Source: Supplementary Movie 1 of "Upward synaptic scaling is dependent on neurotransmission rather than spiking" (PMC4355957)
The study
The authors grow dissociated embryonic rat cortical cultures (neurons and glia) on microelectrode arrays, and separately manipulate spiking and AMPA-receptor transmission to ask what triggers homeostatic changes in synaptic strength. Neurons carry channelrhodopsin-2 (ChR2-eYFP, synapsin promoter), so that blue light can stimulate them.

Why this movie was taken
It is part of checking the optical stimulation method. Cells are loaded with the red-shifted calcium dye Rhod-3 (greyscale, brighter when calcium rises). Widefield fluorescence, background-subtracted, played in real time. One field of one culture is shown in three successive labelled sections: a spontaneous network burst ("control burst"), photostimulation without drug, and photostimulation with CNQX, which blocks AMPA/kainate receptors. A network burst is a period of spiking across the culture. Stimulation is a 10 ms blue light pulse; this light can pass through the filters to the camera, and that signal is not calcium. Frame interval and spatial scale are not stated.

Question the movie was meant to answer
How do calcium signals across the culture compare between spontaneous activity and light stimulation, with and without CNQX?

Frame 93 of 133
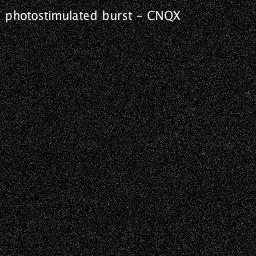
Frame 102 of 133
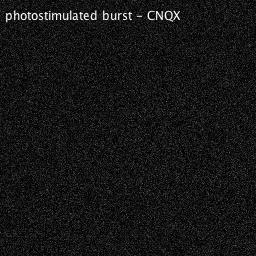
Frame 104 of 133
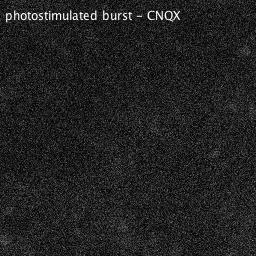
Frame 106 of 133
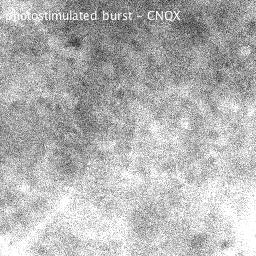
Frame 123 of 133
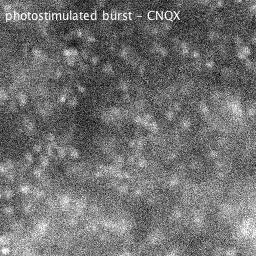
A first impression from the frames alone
Most calcium in CNQX enters well after the light pulse, so the response looks like a triggered secondary burst more than a direct light response. Frames: the first frame after the pulse shows only a faint lift in CNQX, against a clear haze in the drug-free section. In CNQX the signal then grows for several frames, to a peak the notes place about eight frames after the pulse, and holds near it. Knowledge: ChR2 current from a 10 ms pulse ends soon after the light, and this part of the drive should not depend on AMPA receptors. Inference: the direct light-driven calcium may be as small as the faint lift. The large later rise would then come from regenerative firing, probably carried by NMDA receptors, and the quick start without drug would be mostly AMPA recruitment. If so, light in CNQX restores network spiking by starting a different kind of synaptic burst, and does not replace synaptic drive. This matters for how cleanly the method separates spiking from transmission.

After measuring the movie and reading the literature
Light triggers a delayed burst under AMPA block
In the one filmed trial with AMPA receptors blocked, calcium after a brief light flash keeps building for about eight camera frames instead of four, which fits the source paper's own report that the flash sets off a delayed network burst, probably dependent on NMDA receptors.

What could not be tested comes first: the paper shows no CNQX plus APV experiment, the pulse phase in the exposure is unknown, and the movie has one trial per condition.

A blue pulse can raise calcium in two ways: through spikes forced by channelrhodopsin, and through the network burst those spikes ignite. The first reader proposed that the second dominates under AMPA block.

The observation holds. In the single CNQX trial, calcium runs 0.13, 0.43, 0.83, 0.93 of peak, peaks at the eighth frame and stays within 10% of peak for nine frames. Without drug it runs 0.34, 0.89, 0.99, peaks at the fourth and holds for three. The delay appears in 56 of 56 tiles, 15 of 15 tiles with little clipping, and 70 of 70 cell-sized spots chosen in late CNQX frames. These are parts of one trial, not repeats.

One part is weaker than it looked. Delaying the drug-free curve by just under a frame, as pulse phase might, nearly gives the first two CNQX values, so the faint first frame is not firm evidence of a small direct response. The later peak and long hold do not fit such a shift.

The core reading is supported mainly by the paper's spikes. The authors report short-latency ChR2 spikes, then a longer-latency barrage, and suspect NMDA dependence. The direct peak, dip and barrage are plotted in five of five cultures. With APV and light, only the direct peak remains, in one plotted culture with a different virus and greater age. That makes NMDA the likely carrier, not a shown one. AMPA recruitment as the cause of the fast drug-free start is untested.

Some results cut against the reader's emphasis. Without drug, most calcium also arrives after the pulse, so a triggered burst is not special to CNQX. Figure 4e shows a smaller delay than the movie, about 0.34 against 0.26 s by eye, and a higher CNQX peak than with light alone. The authors stress resemblance to spontaneous bursts, with peak amplitudes not different in three cultures. The other movie has no stimulation, so repetition is not testable.

The nearest work is the source paper itself. PMC6742722 reports that AMPA block slows recruitment and lengthens bursts, so a slower calcium rise is expected. What remains new is a frame-by-frame measure of a delay already plotted. The finding is real, ordinary and already reported in essence, and scores low.

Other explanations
1. Pulse phase in the exposure. For: a delay of just under one frame nearly reproduces the first two CNQX values. Against: it does not give the 8th-frame peak and 9-frame hold (capped fit rms 24.5 of 170; even a 1.4-frame shift leaves 21.8). As the cause of the weak first frame about 40%; of the whole difference about 3%.
2. Dye kinetics after a purely direct volley. For: Rhod-3 decay is slow here. Against: same dye and field rise in about two frames without drug; spikes outlast the light by hundreds of ms. About 2%.
3. Clipping or rectification. For: up to 41% clipped. Against: 15 of 15 little-clipped tiles and all masks agree. About 1%.
4. Non-NMDA slow drive (mGluR, stores, ChR2 tail current, disinhibition). For: CNQX does not block these. Against: APV with light removed the late burst with AMPA intact (1 plotted culture). About 15% as main carrier; disinhibition as a helper is plausible.
5. Trial-to-trial variation as the source of the drug difference. For: n = 1 trial per condition; published Fig. 4e shows a smaller delay (peak about 0.34 s against 0.26 s after the flash, by eye) and higher CNQX amplitude than stimulation alone, unlike 0.93 here. Against: Fig. 4e has the same direction of delay, with a deeper notch. About 15%.

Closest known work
PMC4355957 (source, opened): nearest; same culture type and the same finding of a direct volley then a delayed burst, suspected NMDA-dependent. Left over: a frame-by-frame measure of slower calcium in CNQX than with light alone, from one trial.
PMC6742722 (opened): AMPA block slows electrode recruitment and lengthens spontaneous bursts in rat cortical cultures; NMDA receptors sustain them. No light, no calcium.
PMC4490717 (opened): optical control in CNQX or AP5; burst shape largely kept in CNQX, bursts shorter in AP5. Spikes only; its figures were not seen.
PMC11213567 (opened): light in 20 uM CNQX triggers natural-looking bursts; attributes bursts under AMPA block to NMDA transmission. 50-100 ms pulses; no calcium in the passages read.

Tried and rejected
Clipping as the cause: rejected by masks and 15 of 15 little-clipped tiles. Noise-only frame 104: rejected. Residual flash light: one flash frame per section, and 104 is dimmer than 64. Pulse phase: rejected for the late peak and hold, not for the weak first frame; my earlier statement that phase could not explain the early rise was too strong and is withdrawn. Frame 104 spots as directly driven cells: not accepted; frame 65 also has 3, and the same spots exceed their surroundings later in all sections. 'Twofold slower' as a general claim: withdrawn; Fig. 4e suggests about 1.3-fold by eye. Frame interval not found in the passages read.

